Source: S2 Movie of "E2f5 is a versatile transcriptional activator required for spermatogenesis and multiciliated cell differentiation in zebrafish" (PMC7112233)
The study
The authors made zebrafish e2f4 and e2f5 mutants with CRISPR/Cas9 and examined what these two transcription factors do in development, including in multiciliated cells. These cells carry bundles of motile cilia and are found in, among other places, the pronephric (embryonic kidney) tubules, next to ion-transporting principal cells.

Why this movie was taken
To examine cilia in a live e2f4;e2f5 double mutant larva at 5 days post-fertilization, for comparison with a wild-type larva (S1 Movie). The region is the proximal straight tubule of the pronephros. The larva was treated with PTU to prevent pigmentation and anaesthetised with tricaine. Single panel, grey high-speed video through a 100x oil objective; no fluorescent marker is described. Recorded at 500 frames per second; the stated playback is 25 per second. The printed clock (text mirrored) runs from -5576.2 to -4476.2 ms, about 1.1 s of real time. No scale bar; no structures are labelled in the frames.

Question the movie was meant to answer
Do cilia in the mutant tubule move, and if so, how?

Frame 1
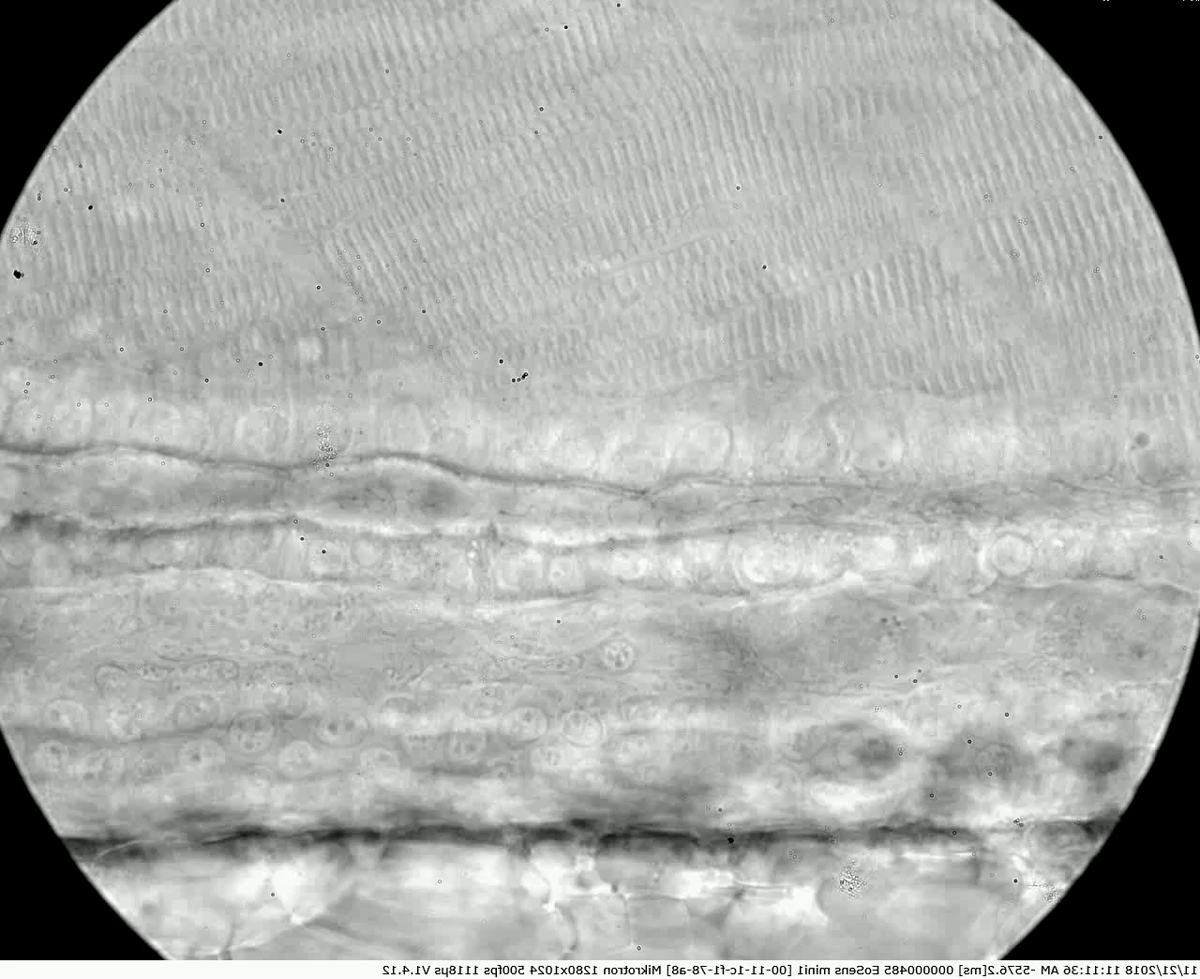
The pronephric tubule carries filtrate away from the glomerulus through a simple epithelial tube. In wild-type larvae, multiciliated cells project bundles of about 15 cilia that beat together and help drive fluid along the lumen (PMC9844391). Scattered among them, principal (transporter) cells move ions; they are usually described as bearing one cilium each, although some work doubts that the proximal ones are ciliated at all (PMC9844391). To build a bundle, a multiciliated cell must first amplify its centrioles into many basal bodies. E2F4 or E2F5 works with Multicilin to switch on those genes (PMC6098136). Losing both could therefore remove the bundles, while single cilia, which need only the existing centriole pair, might survive and still beat.

Here the tubule is intact: two rows of epithelial cells with round nuclei flank an open lumen, below the striated trunk muscle. The lumen is about twice as wide on one side of a pinch as beyond it, which may be partly the plane of focus and does not by itself show dilation. Fine, curved filaments, probably individual cilia seen without label, lie in both stretches, and I see no obvious thick bundle in this plane. Their bent shapes could be phases of a beat or a static posture, so a single frame cannot yet say whether they move.

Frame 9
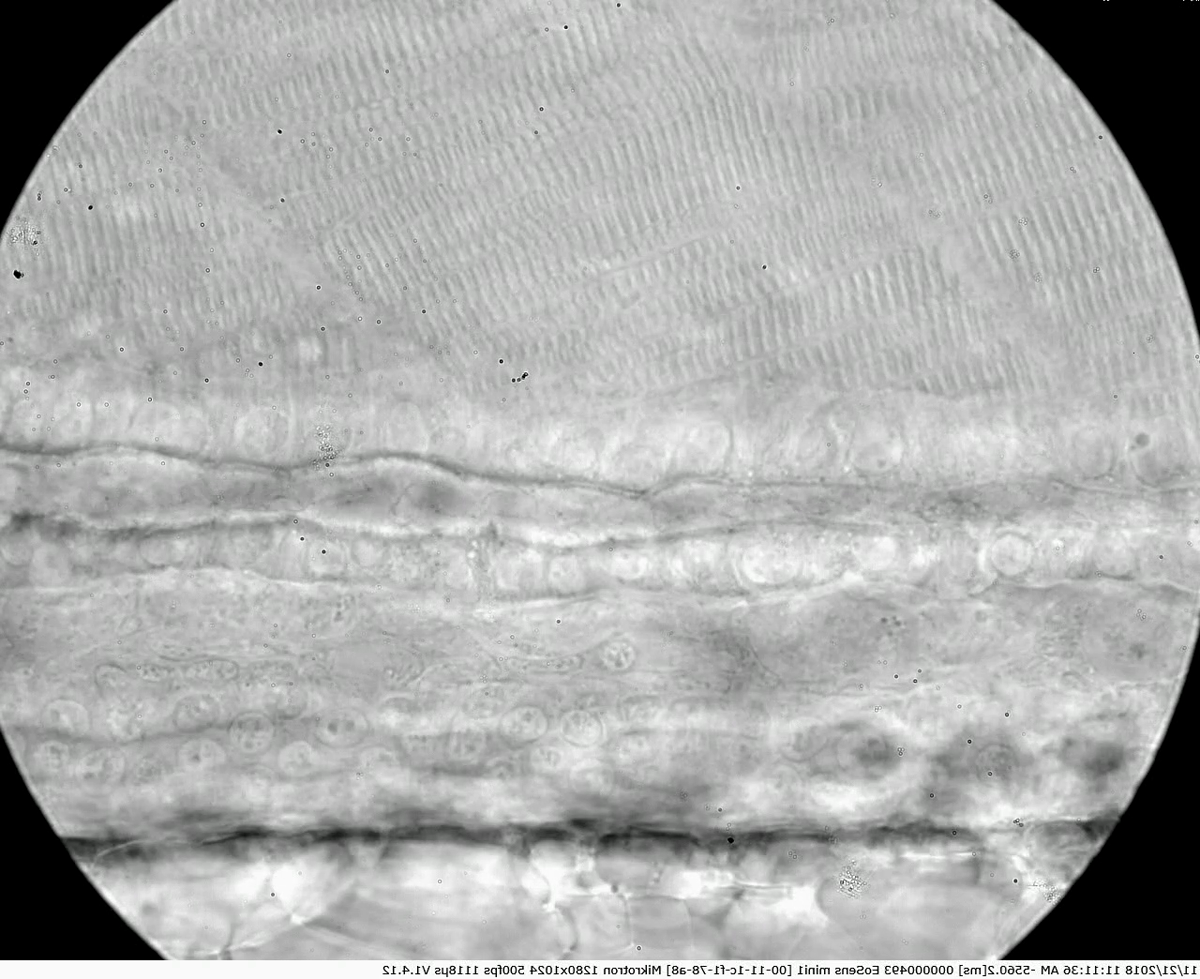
Cilia in the mutant tubule are probably motile, on both sides of the pinch. Over these 16 ms, the fine filaments in the narrower stretch of lumen lose the curved outlines they had before and become fainter or shift. In the wider stretch, other filaments swing from short curves into hooked and slanted shapes. The tubule walls, the epithelial nuclei and the muscle striations stay put. The change is therefore local to the lumen rather than a movement of the larva, and it is too fast for any change in cell shape. Dynein-driven bending of axonemes fits this timescale, since motile cilia commonly beat tens of times per second.

A cilium pushed by fluid or swinging out of the focal plane could look similar, so a repeated return to the same bend is still needed to establish a beat. No thick, coordinated bundle sweeps through this plane, which remains compatible with missing multiciliated tufts and surviving single cilia, but does not prove it.

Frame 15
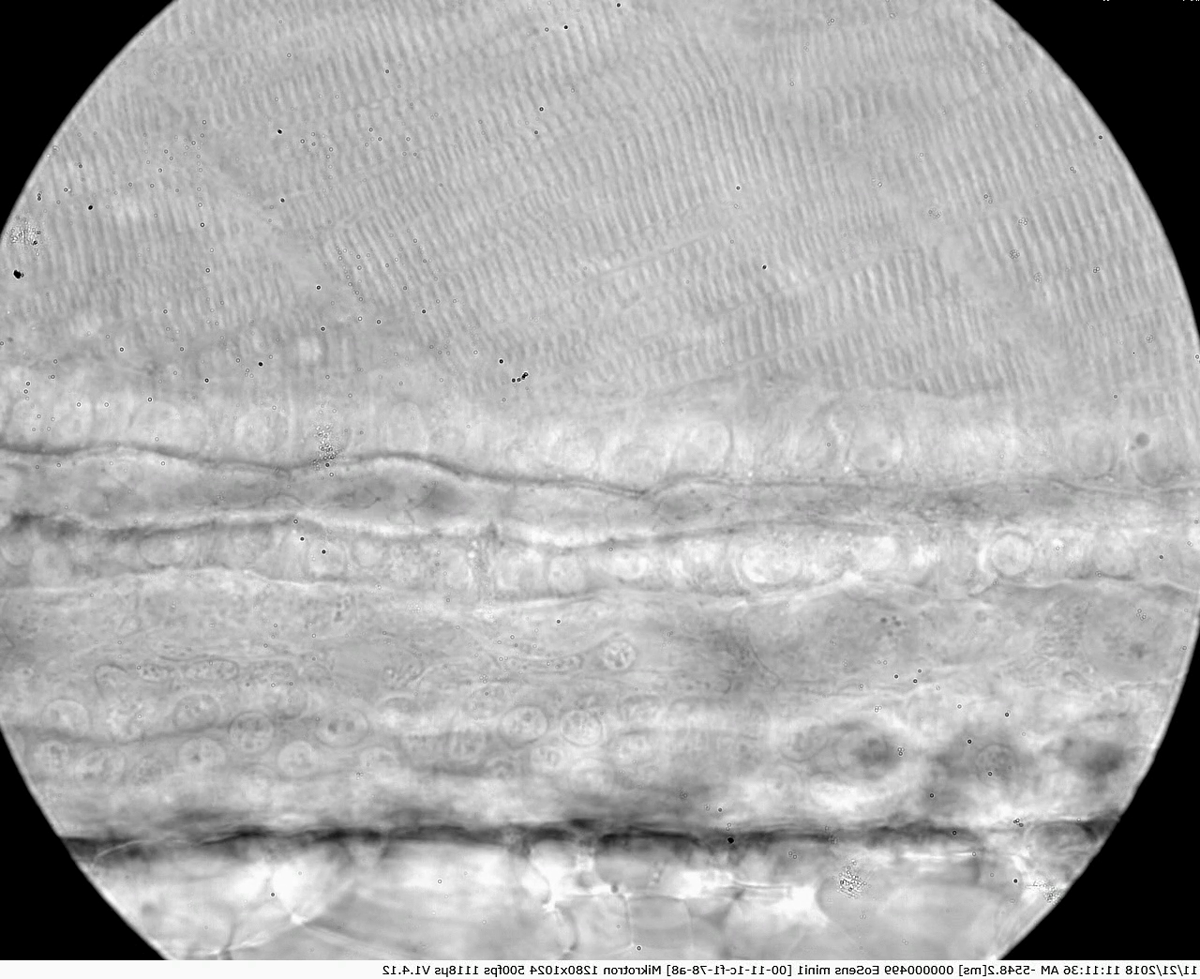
The movement in the mutant lumen looks like the bending of individual cilia. Over these 12 ms, thin filaments in the wide stretch and beyond the pinch change outline and contrast by small steps, while the epithelial walls and neighbouring nuclei hold still. Gradual reshaping fits a bend travelling along an axoneme as its dyneins slide the microtubule doublets, more than debris carried past by flow, although passive deflection is not excluded.

The broader dark patches in the same lumen keep their place, so they are probably out-of-focus wall or cell surface rather than beating tufts, even though filaments move across them. Several filaments lie close together and cross near these patches, so one outline may combine two cilia. No filament has clearly returned to its starting shape in so short a time, so rhythm and frequency remain open. The filaments reshape one by one rather than as a unit, which still favours single cilia.

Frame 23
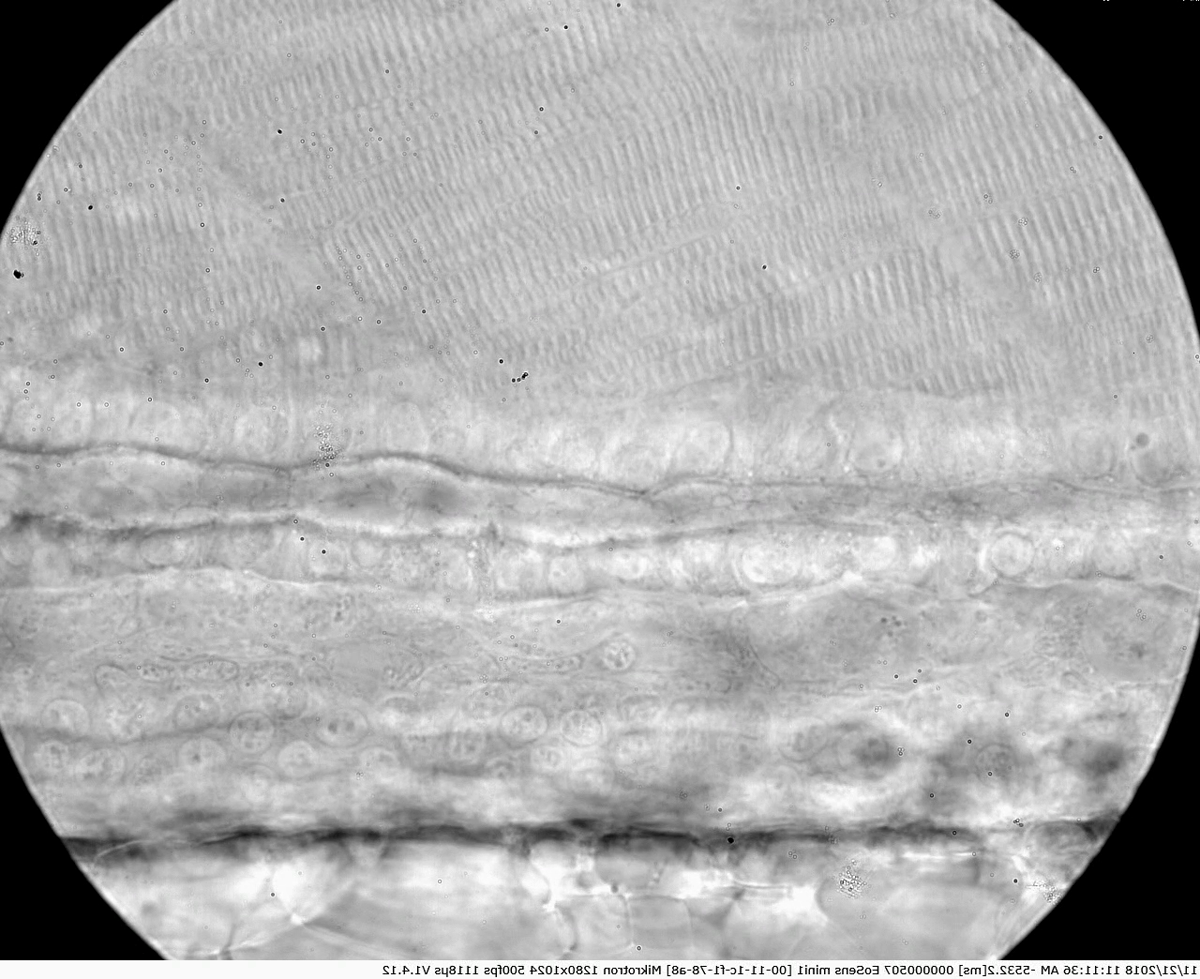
A cilium in the wider part of the mutant tubule is probably bending actively while anchored to the epithelium. Over these 16 ms, the fine filaments at the two dark patches change from a short, curved, partly crossing profile to a straighter one lying more along the lumen, then grow less distinct. At the same time a dark point on one shaft starts beside the wall on the muscle side, next to the first patch, and slides into the lumen. That is expected if a bend begins near a fixed base and travels toward the tip, with the point marking where the shaft runs along the line of sight. Debris in the flow would not start from a wall in this way. The fading probably means that part of the shaft has swung out of the thin focal plane, since axonemal bends need not stay in one plane.

The dark patches and the cell borders hold still, so the movement belongs to the filaments. I still see no dense tuft sweeping with them, consistent with single cilia, though the cell that bears this one cannot be assigned. No full return is clear yet, so rhythm remains unproven.

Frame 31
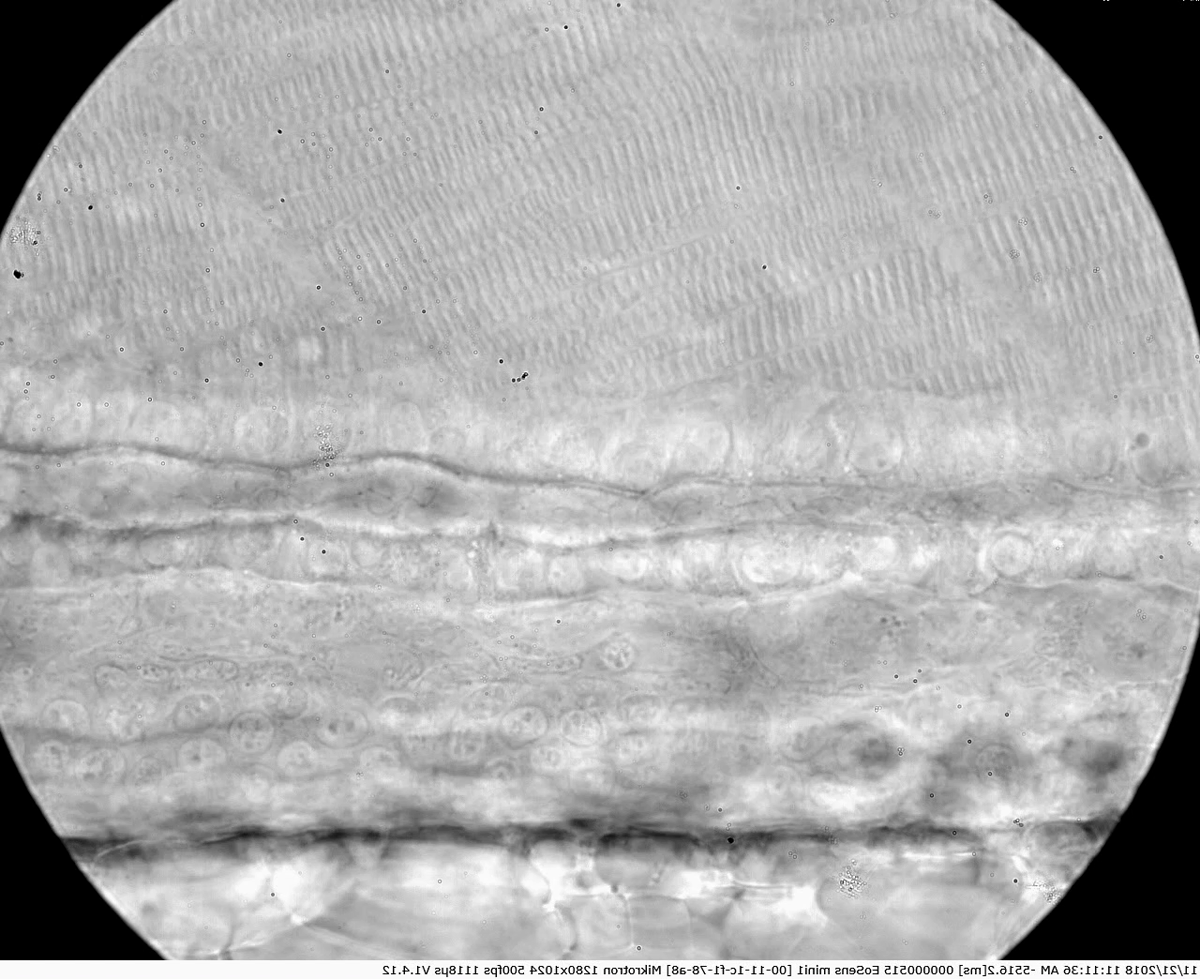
A cilium in the wider part of the mutant tubule appears to be bending back, as expected if dyneins on opposite sides of its axoneme take turns pulling. The filament between the two dark patches starts as a thin, nearly straight trace, becomes faint and wavy, and by the end of these 16 ms shows a distinct curved, almost looped outline. Another fine curve comes into view farther along the same lumen, while the epithelial walls and nuclei stay still.

Recovery of curvature in the same place, after the straightening in the previous interval, strengthens the case for active beating over a single deflection by flow. Curved to straighter to curved again spans about 32 ms, which would fit roughly 30 beats per second if it is one cycle of one cilium. I cannot confirm that, because the new curve does not clearly match the earlier one and overlapping neighbours could mimic a return. The traces remain separate, with no bundle moving as a unit in this plane.

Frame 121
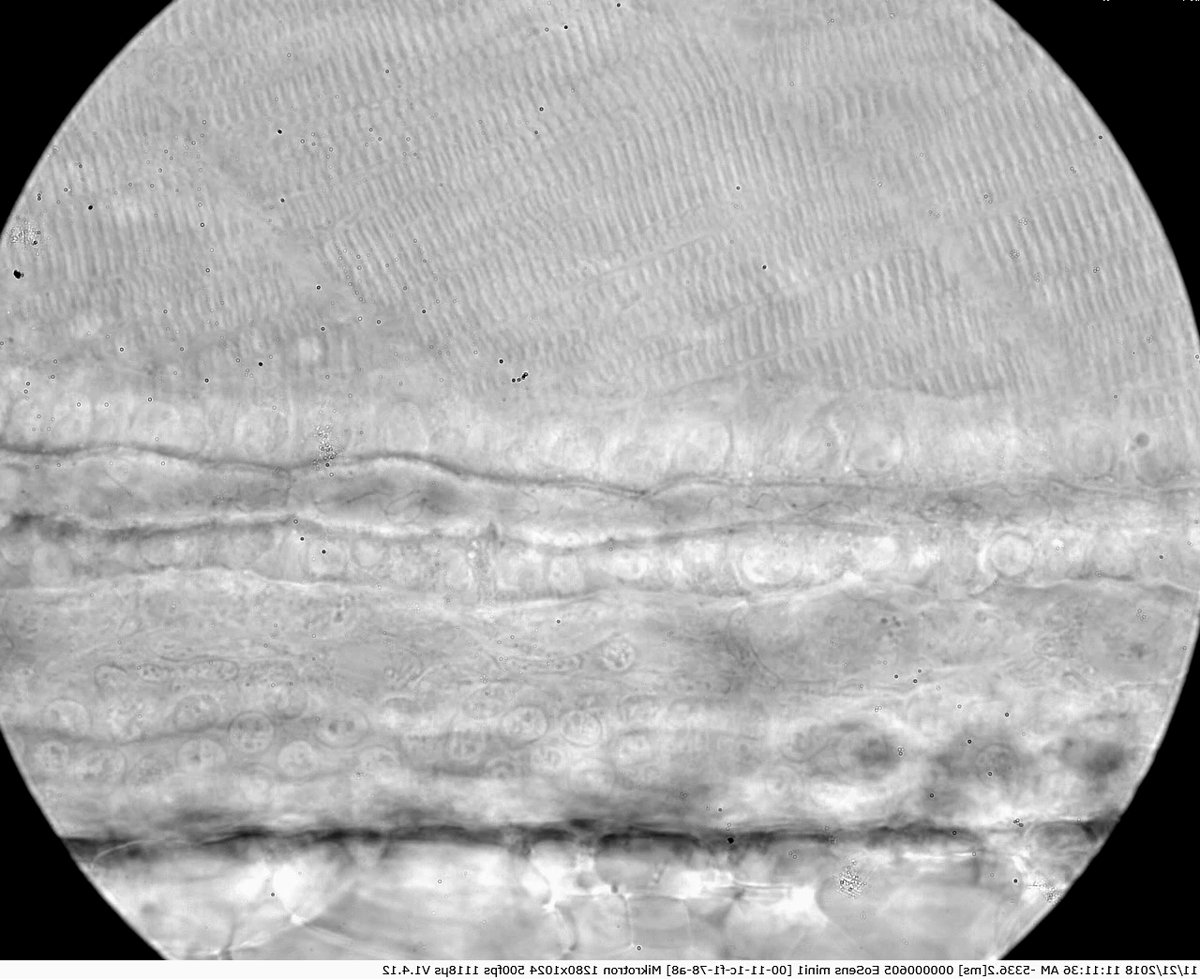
Cilia in the mutant tubule are beating rhythmically, but not at one shared rate. At the two dark patches, filaments repeatedly pass from a slanted, drawn-out trace to short, dark curves and a wavy outline, and return to the slanted trace about every 30 ms, or about 34 beats per second. Other cilia keep their own pace: in the widest stretch one beats about 26 times per second and a close neighbour about 56, and beyond the pinch others run near 41 and 47. Passive flow or drifting debris would not restore the same bends in the same places at different rates side by side. The axonemes therefore probably have working dyneins despite loss of both E2Fs.

Across these 180 ms, about six cycles at the patches, several shafts pivot about fixed points at the walls, and their bends run away from those points into the lumen. That is what anchored cilia with base-to-tip bends would do. The lumen keeps its width. The separate traces and unequal rates fit single cilia better than tufts beating as units, though the cell types and fluid transport cannot be seen.

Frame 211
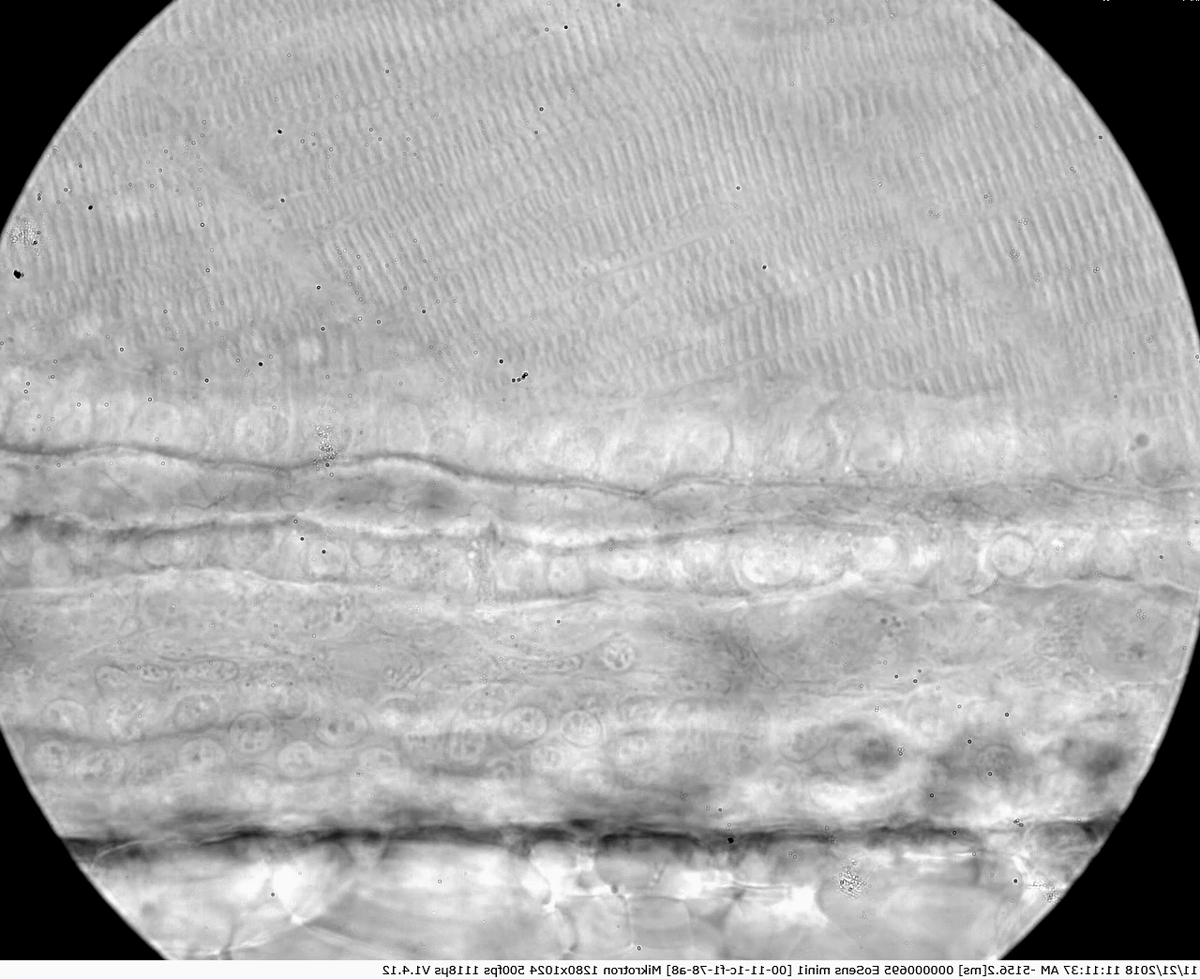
The mutant cilia keep beating through this further 180 ms, with no change in the state of the tubule. At the two dark patches, filaments again pass through wavy, looped and drawn-out slanted outlines and return after about 30 ms, at about six more cycles. The cilia elsewhere hold their faster or slower rates. Sustained beating in one place implies that axonemal dyneins are steadily using ATP. At the widest end a slow cilium, near 16 beats per second, drops out of view for about 130 ms, starting in this interval; straight, slanted traces appear close by meanwhile, so it has probably swung out of focus rather than stopped. The trunk muscle stays still, as expected because tricaine blocks sodium-channel excitability, which cilia do not need to bend.

In cultured mouse cells, Multicilin with activated E2f4 switches on both the centriole genes and Foxj1, a driver of motility genes (PMC6098136). Persistent beating here therefore means that motility genes are probably still switched on by some route that does not need E2f4 or E2f5. Separate filaments and no tuft in this plane fit loss of basal-body multiplication, but the cilia could belong to principal cells or to multiciliated-fated cells that made only one cilium; these frames cannot tell.

